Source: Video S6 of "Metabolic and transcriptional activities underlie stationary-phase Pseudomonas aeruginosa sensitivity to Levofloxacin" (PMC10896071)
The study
The authors treat stationary-phase cultures of the bacterium Pseudomonas aeruginosa (strains PAO1 and PA14) with the fluoroquinolone antibiotic levofloxacin (Levo), which inhibits DNA topoisomerases, and follow single cells by time-lapse microscopy, with E. coli as a comparison.

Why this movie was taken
It is the first replicate for PAO1 ΔrecA, a strain lacking recA, which encodes a key protein of the DNA damage-induced SOS response; wild-type PAO1 was filmed separately. Cells were grown for 16 h in defined medium with succinate, then seeded on a 1.5% agarose pad made from the culture's own cell-free spent medium plus 5 µg/mL Levo and 16 µM propidium iodide. Levo is present throughout. Single panel: phase contrast (grey; intact cells look dark) merged with propidium iodide fluorescence (red), a dye the authors use to mark non-viable cells with compromised membranes. 63× objective, 37 °C, one image every 10 min; the printed clock (h:min) runs from 00:00 to 23:10. Scale bar 20 µm.

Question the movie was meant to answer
Without recA, what happens to the shape, integrity and propidium iodide staining of individual cells during about a day in Levo?

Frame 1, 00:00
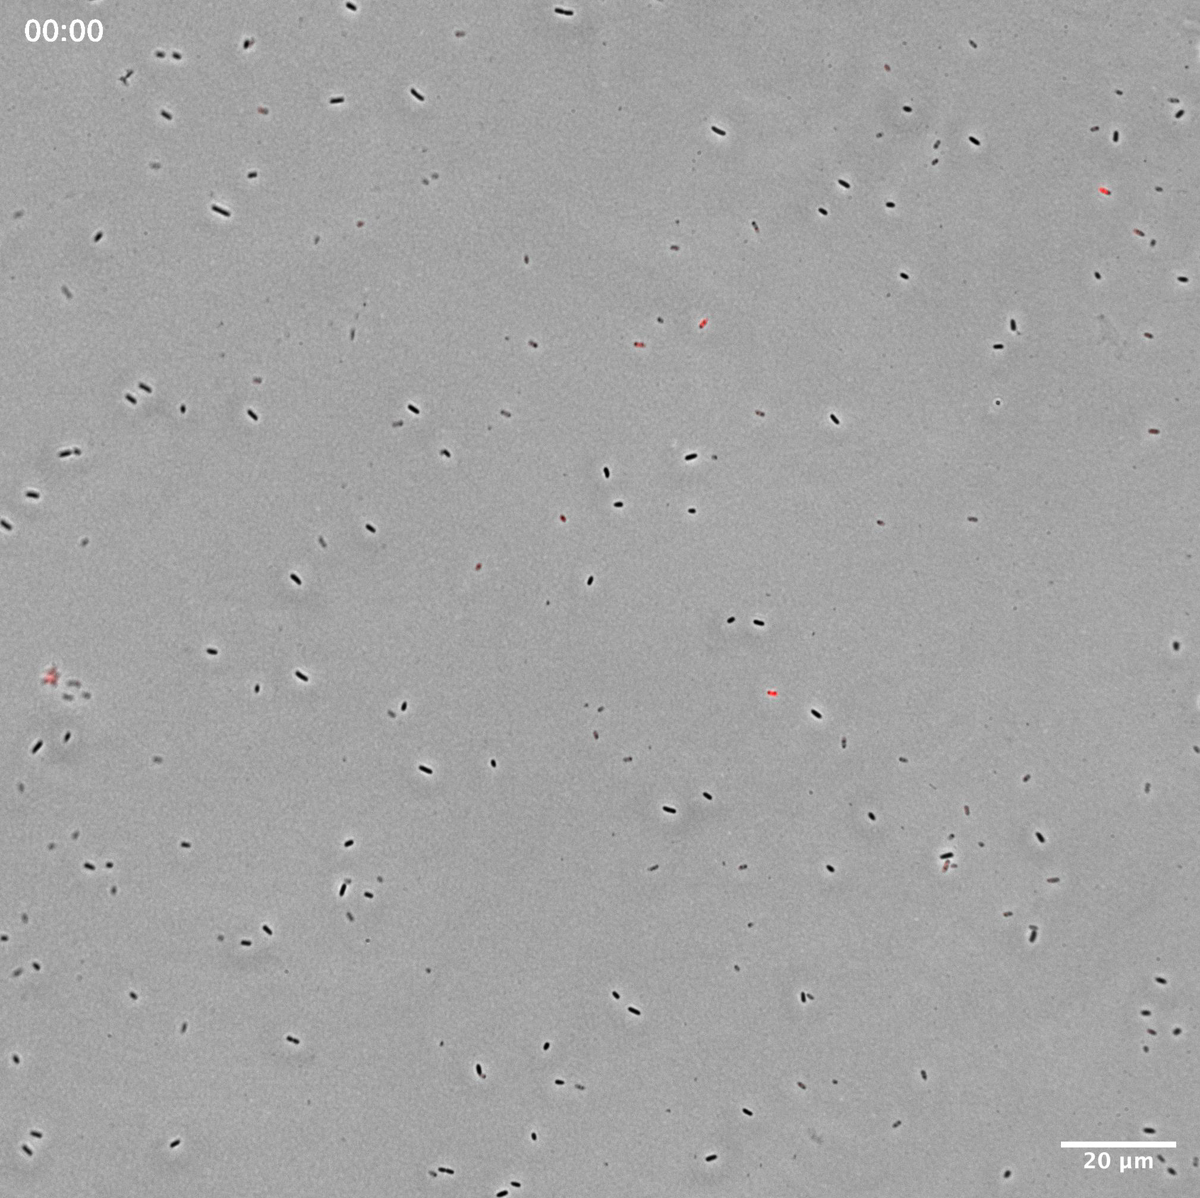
These are single *P. aeruginosa* cells that have run down their succinate medium and now sit on a pad of that same spent medium plus drug. Most are short, separate rods about 2 µm long, as expected when stationary-phase cells make their last divisions without regrowing. Levofloxacin acts on gyrase and topoisomerase IV, trapping each on DNA it has cut. In other work, these complexes become double-strand breaks, especially when replication or transcription runs into them. RecA normally coats the resulting single-stranded DNA, driving recombinational repair and making LexA cleave itself, which switches on SOS genes, including division inhibitors. In *P. aeruginosa* it also makes a second repressor, PrtR, cleave itself, which releases pyocin genes and their lysis enzymes (PMC8609362). Without RecA, both repair and these responses should be lost, so the movie tests which drug-induced changes in shape and integrity still occur.

At time zero the population is already mixed. Many rods are phase-dark, so their cytoplasm is dense and their envelope probably intact, and they exclude propidium iodide. Others are pale grey, suggesting lost cytoplasmic content, and some of these stain faintly; a few cells stain strongly, so the dye has reached their nucleic acids. This damage probably arose during culture rather than from minutes in Levo. The study's wild-type film also opens with many stained and pale cells, so loss of RecA need not be the cause.

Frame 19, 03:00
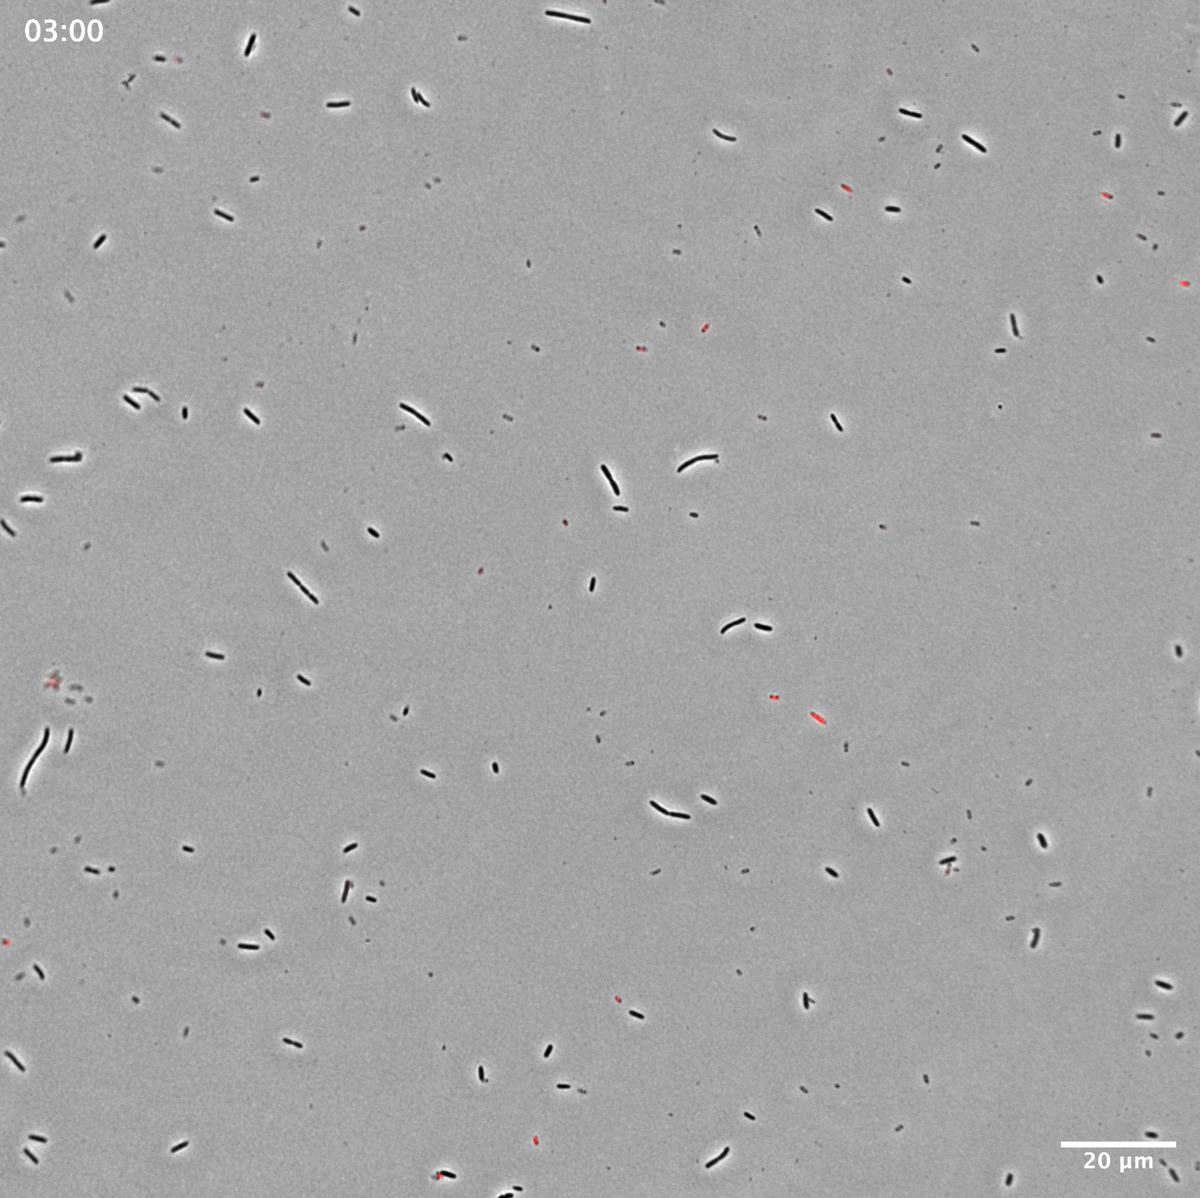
Most intact cells have resumed growth despite Levo on their own spent medium; residual nutrients, perhaps helped by better oxygenation, probably support synthesis. The typical dark rod lengthens from about 2 to 3 µm, some reach about 5–10 µm, and the longest slightly exceeds that, while the pale cells stay unchanged and are probably inert. A few long cells are kinked or pinched, so division is not blocked uniformly. Since the strain cannot induce RecA-dependent SOS, elongation here does not need SOS division inhibitors. Poisoned topoisomerases probably leave chromosomes broken or unsegregated, and the nucleoid left at midcell may hinder septation.

A minority has also lost its membrane barrier, roughly one in twelve of the rods that began dark. Most of these are still short when they take up propidium iodide, but one first elongated to about 3 µm, then stained between 02:00 and 02:30. These cells keep rod-shaped outlines, which suggests permeabilization rather than explosive lysis.

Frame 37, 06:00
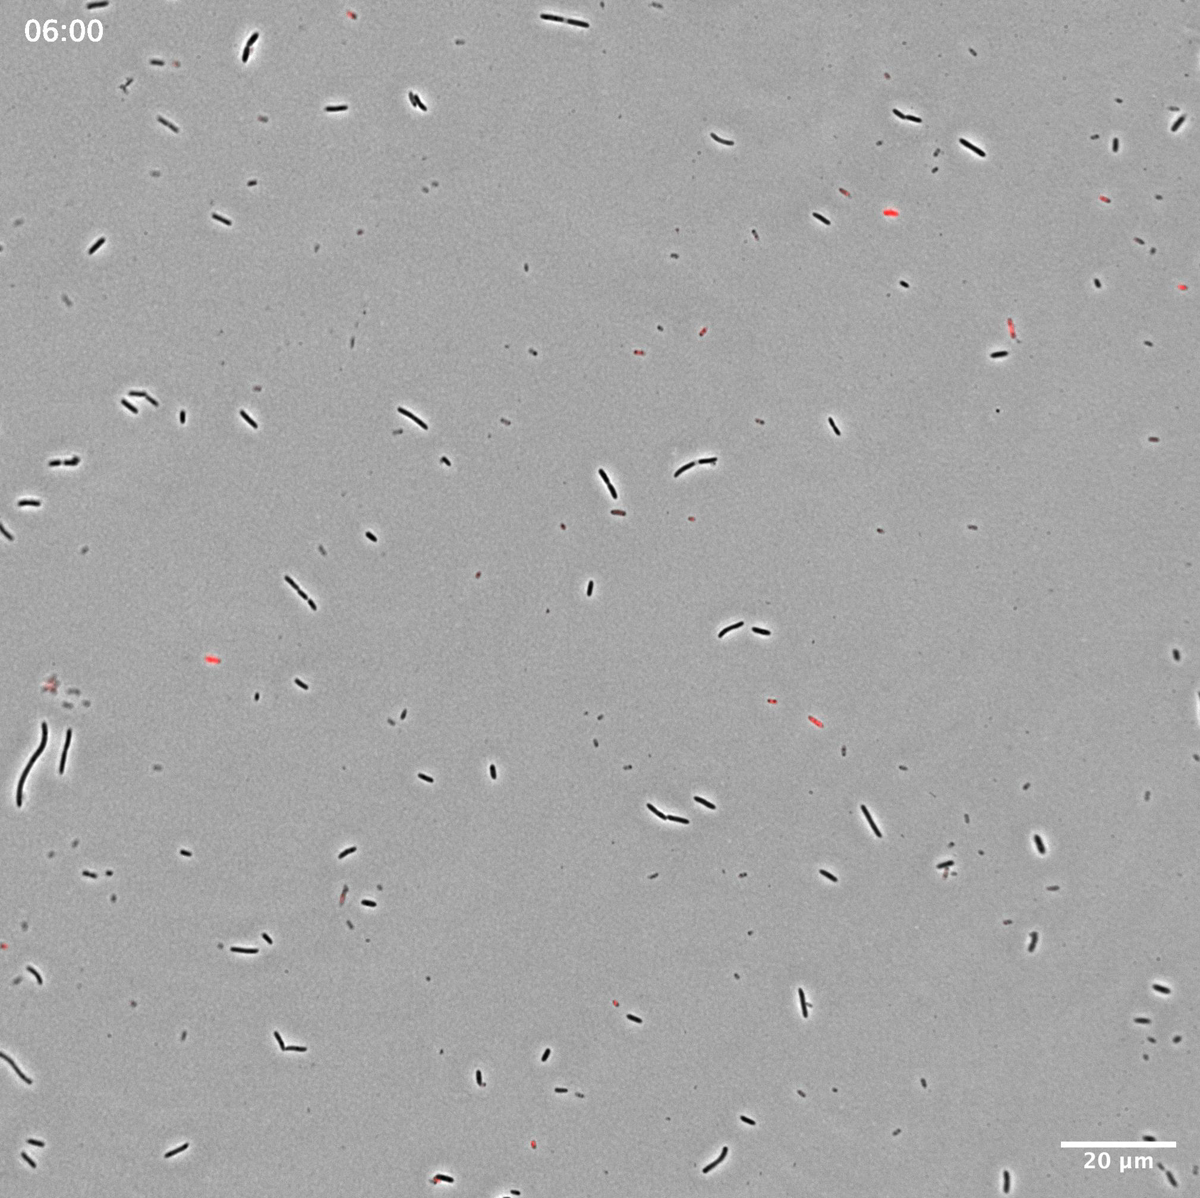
Growth is now splitting the population: most intact rods have nearly stopped lengthening, while a few keep elongating. The longest filament grows from about 11–12 to 15 µm, and its neighbour nearly doubles to about 8 µm. These cells still make envelope despite topoisomerase poisoning, probably varying with residual nutrients and the extent of DNA damage.

Several cells now look like end-to-end pairs, and one like a chain of unequal segments, but the divisions between segments are not all alike. In one bent pair the halves hinge apart, which fits completed septation, possible because no RecA-dependent SOS inhibitor holds division back. In the chain and another long cell, narrow pinches persist at fixed places, fitting partial or finished constriction. In two smooth rods, however, a pale gap opens abruptly (about 04:10 and 05:20) while total length hardly changes. There the cytoplasm has probably drawn back locally inside a continuous wall, as in plasmolysis, so a gap alone does not prove division.

Permeabilization continues about as often as in the first three hours. Two dark rods stain around 03:10; two more stain between 05:00 and 05:30, one an elongated cell that first turned paler. That order suggests cytoplasmic leakage before detectable dye entry. Stained remnants persist, so abrupt dispersal is not evident.

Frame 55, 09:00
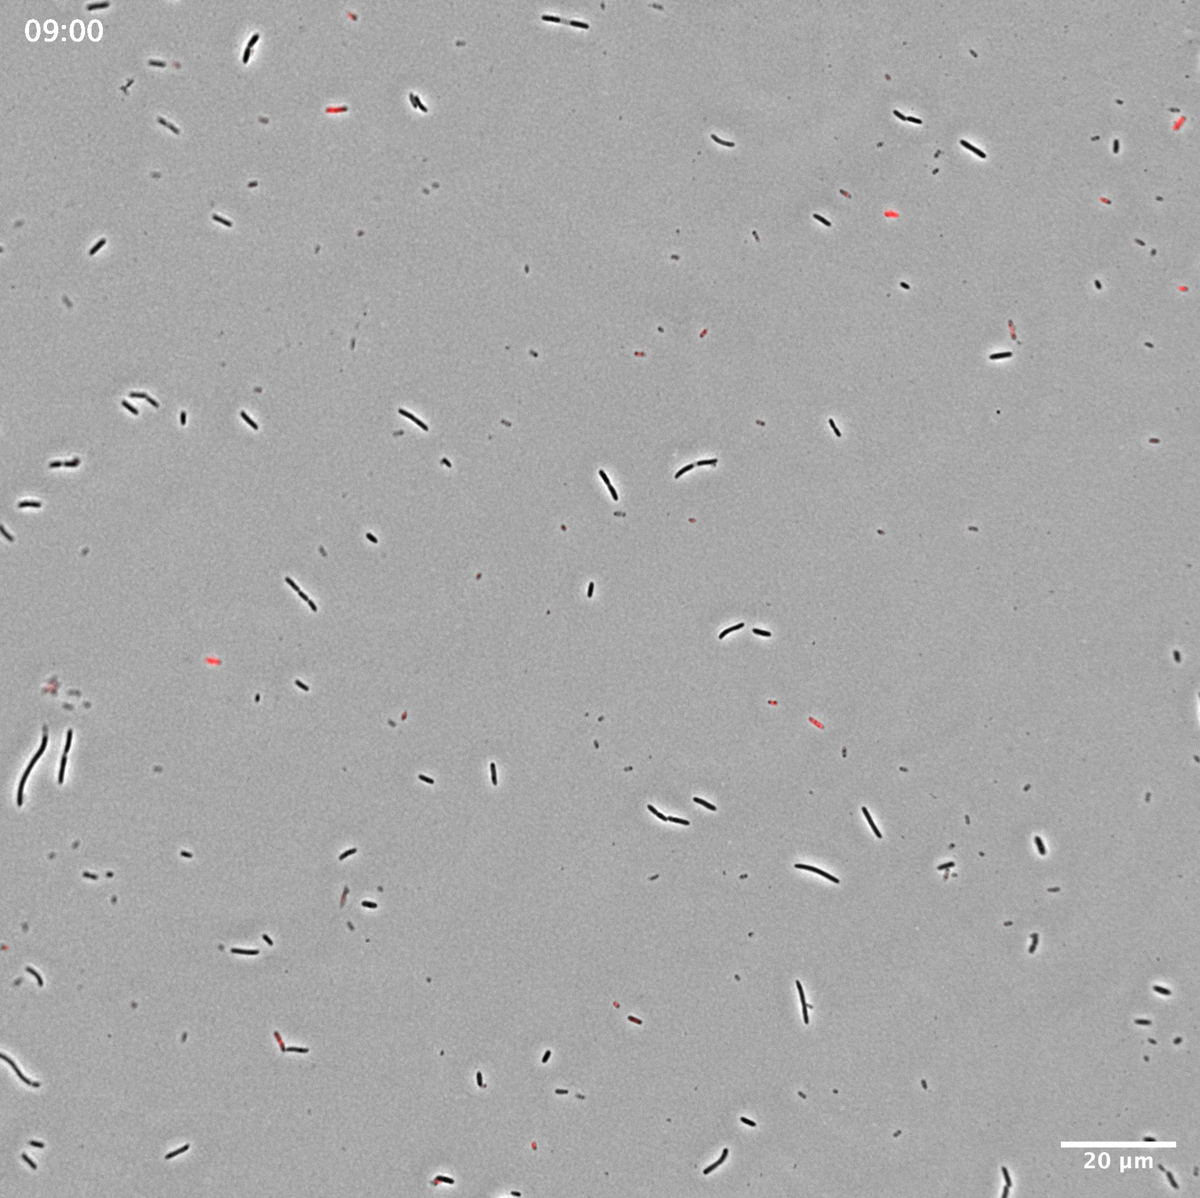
Regrowth is now confined to a few cells and is not synchronous. One rod that was only about 3 µm long at 06:00 accelerates after about 07:00 and reaches roughly 8 µm, and another grows from about 5 to nearly 8 µm, so some cells start or accelerate late, probably through differences in damage or metabolism that do not depend on RecA repair. Most other rods scarcely lengthen.

The longest filament has stalled near 15 µm and then changes abruptly: between 06:30 and 06:50 about 2 µm at one pole turns pale while its outline remains. Its cytoplasm has probably drawn back from the pole inside an intact wall, and the boundary of the dense region then creeps further from the tip; an emptied, septated polar compartment is less likely, because such a boundary should stay fixed. No dye enters, so the membrane around the remaining cytoplasm probably still holds. Its neighbour reaches about 10 µm and narrows near its middle.

Loss of the membrane barrier remains sporadic: one rod stains by 06:30, another between 08:30 and 09:00, the latter still dark shortly before. In one end-to-end pair, a single member takes up propidium iodide by 08:30 while its partner stays dark, which suggests septation had separated their cytoplasms. Some older stained remnants fade or turn pale, probably through nucleic acid loss or bleaching, so an unstained pale cell is not necessarily one that was never permeabilized.

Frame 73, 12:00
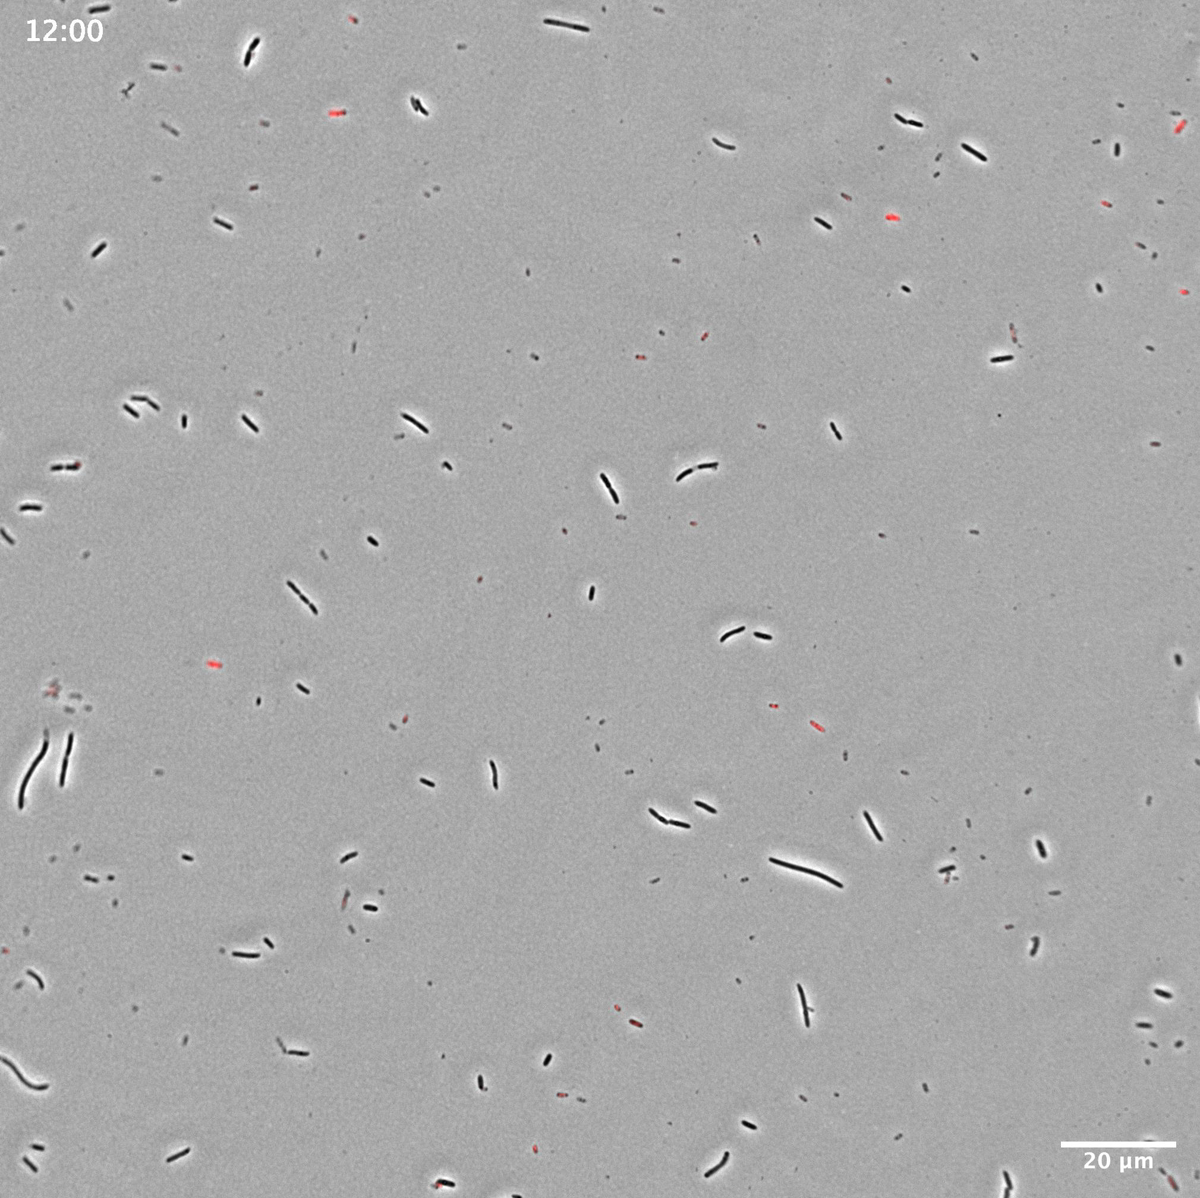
Most surviving cells have stopped growing, but two late starters show that biosynthetic capacity persists. The larger lengthens from about 8 to 13–14 µm, mostly before 11:00, then slows; a second, short rod creeps from about 4 to 5 µm. The larger stays unstained and lacks a clear constriction, so its envelope grows without completed division, and RecA-dependent SOS is not needed for this. Blocked chromosome segregation probably contributes. The 15 µm filament remains stalled.

One apparent end-to-end pair becomes a continuous rod of almost unchanged total length in a single ten-minute step, around 11:00. Its pale midzone turns intermediate grey while its dark ends become slightly less dense. Cytoplasm has therefore probably spread back into a shared envelope and been diluted, so the earlier gap was not a finished septum. Such re-expansion may mean that the inner membrane has begun to leak small solutes and no longer holds the cytoplasm compact.

Barrier failure continues sporadically: a short, previously dark rod stains by 11:30, and one end of a chained cell now stains. Another rod turns pale without evident dye. The previously stained pair member has lost its signal and paled beside a still-dark partner, probably by losing nucleic acid, so staining underreports accumulated death.

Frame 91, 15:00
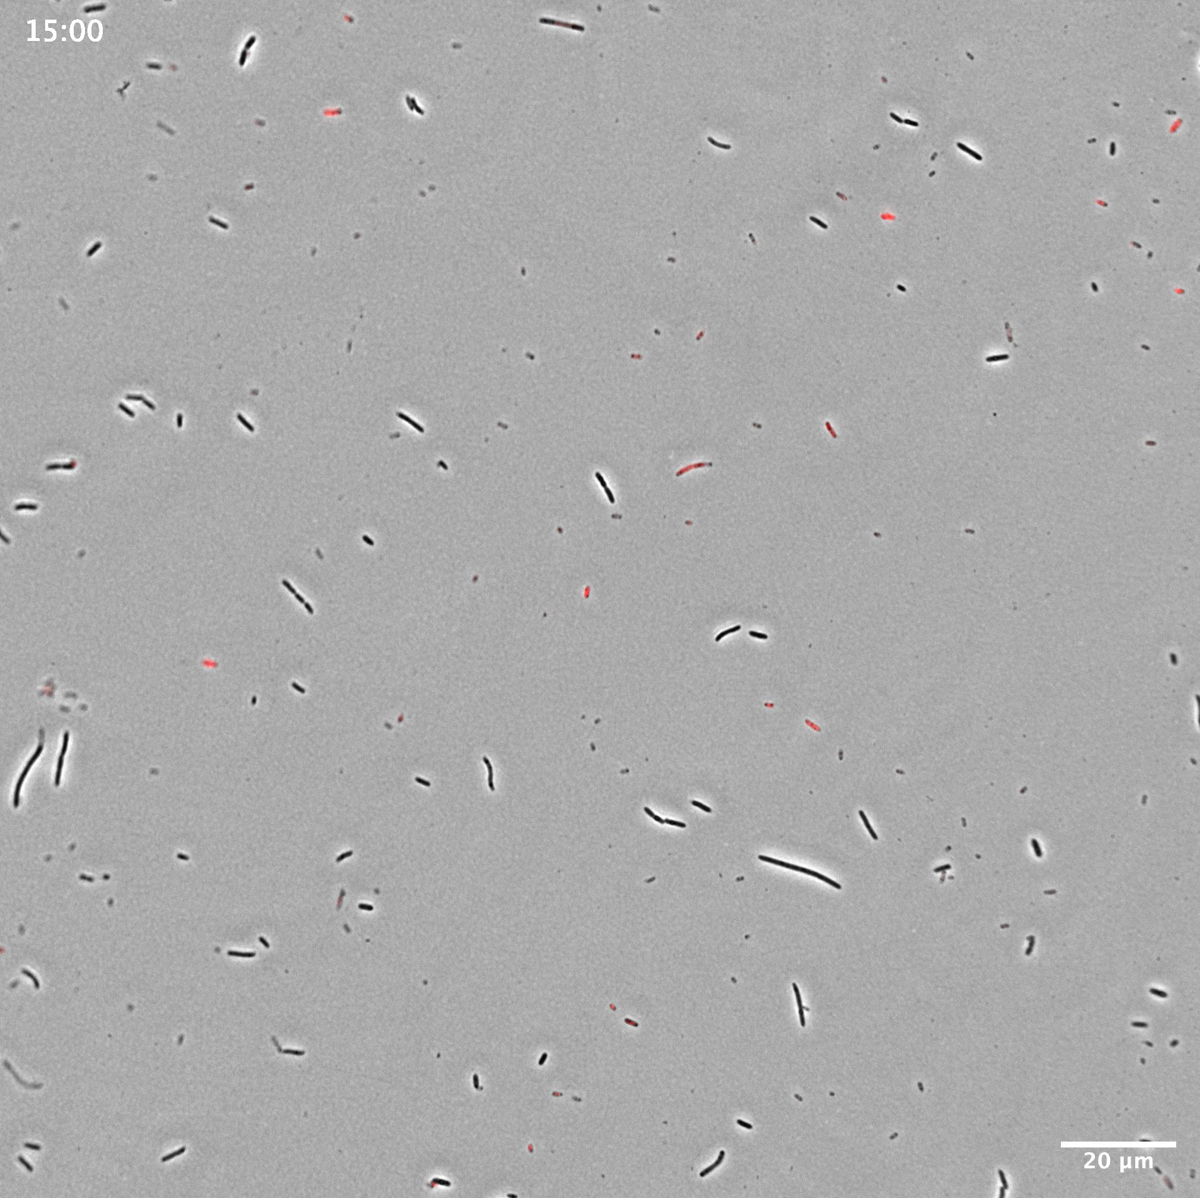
Loss of cell integrity now outweighs growth, and it takes at least two forms. A long curved filament pales between 13:00 and 13:30 and again by 13:50, keeping its outline without evident propidium iodide. It has probably leaked much of its cytoplasm, and nucleic acid with it, through an envelope whose wall still holds shape. This differs from explosive lysis, although a brief stained phase could fall between the sampled times.

Other cells lose their barrier while retaining stainable nucleic acid: one short rod stains by 12:30, and another, previously dark, by 14:30. One apparent end-to-end pair fails in steps. Its pale gap closes at 13:00 as one half becomes paler and spreads into it; the other half stays dense behind a sharp boundary until 14:00, and the whole length stains at 14:20. The halves were thus probably separate membrane compartments failing an hour apart. In another rod the dense cytoplasm shrinks back to about 5 µm and then, at 14:30, abruptly re-expands to about 6 µm and lightens, without dye. With the pair that became continuous around 11:00 now staining faintly along its middle, re-expansion looks more like early membrane failure than recovery.

The larger late starter still elongates slowly, from about 14 to 15 µm, and excludes the dye. Most other dark rods barely change. Because long and short cells both fail, elongation alone does not predict death here.

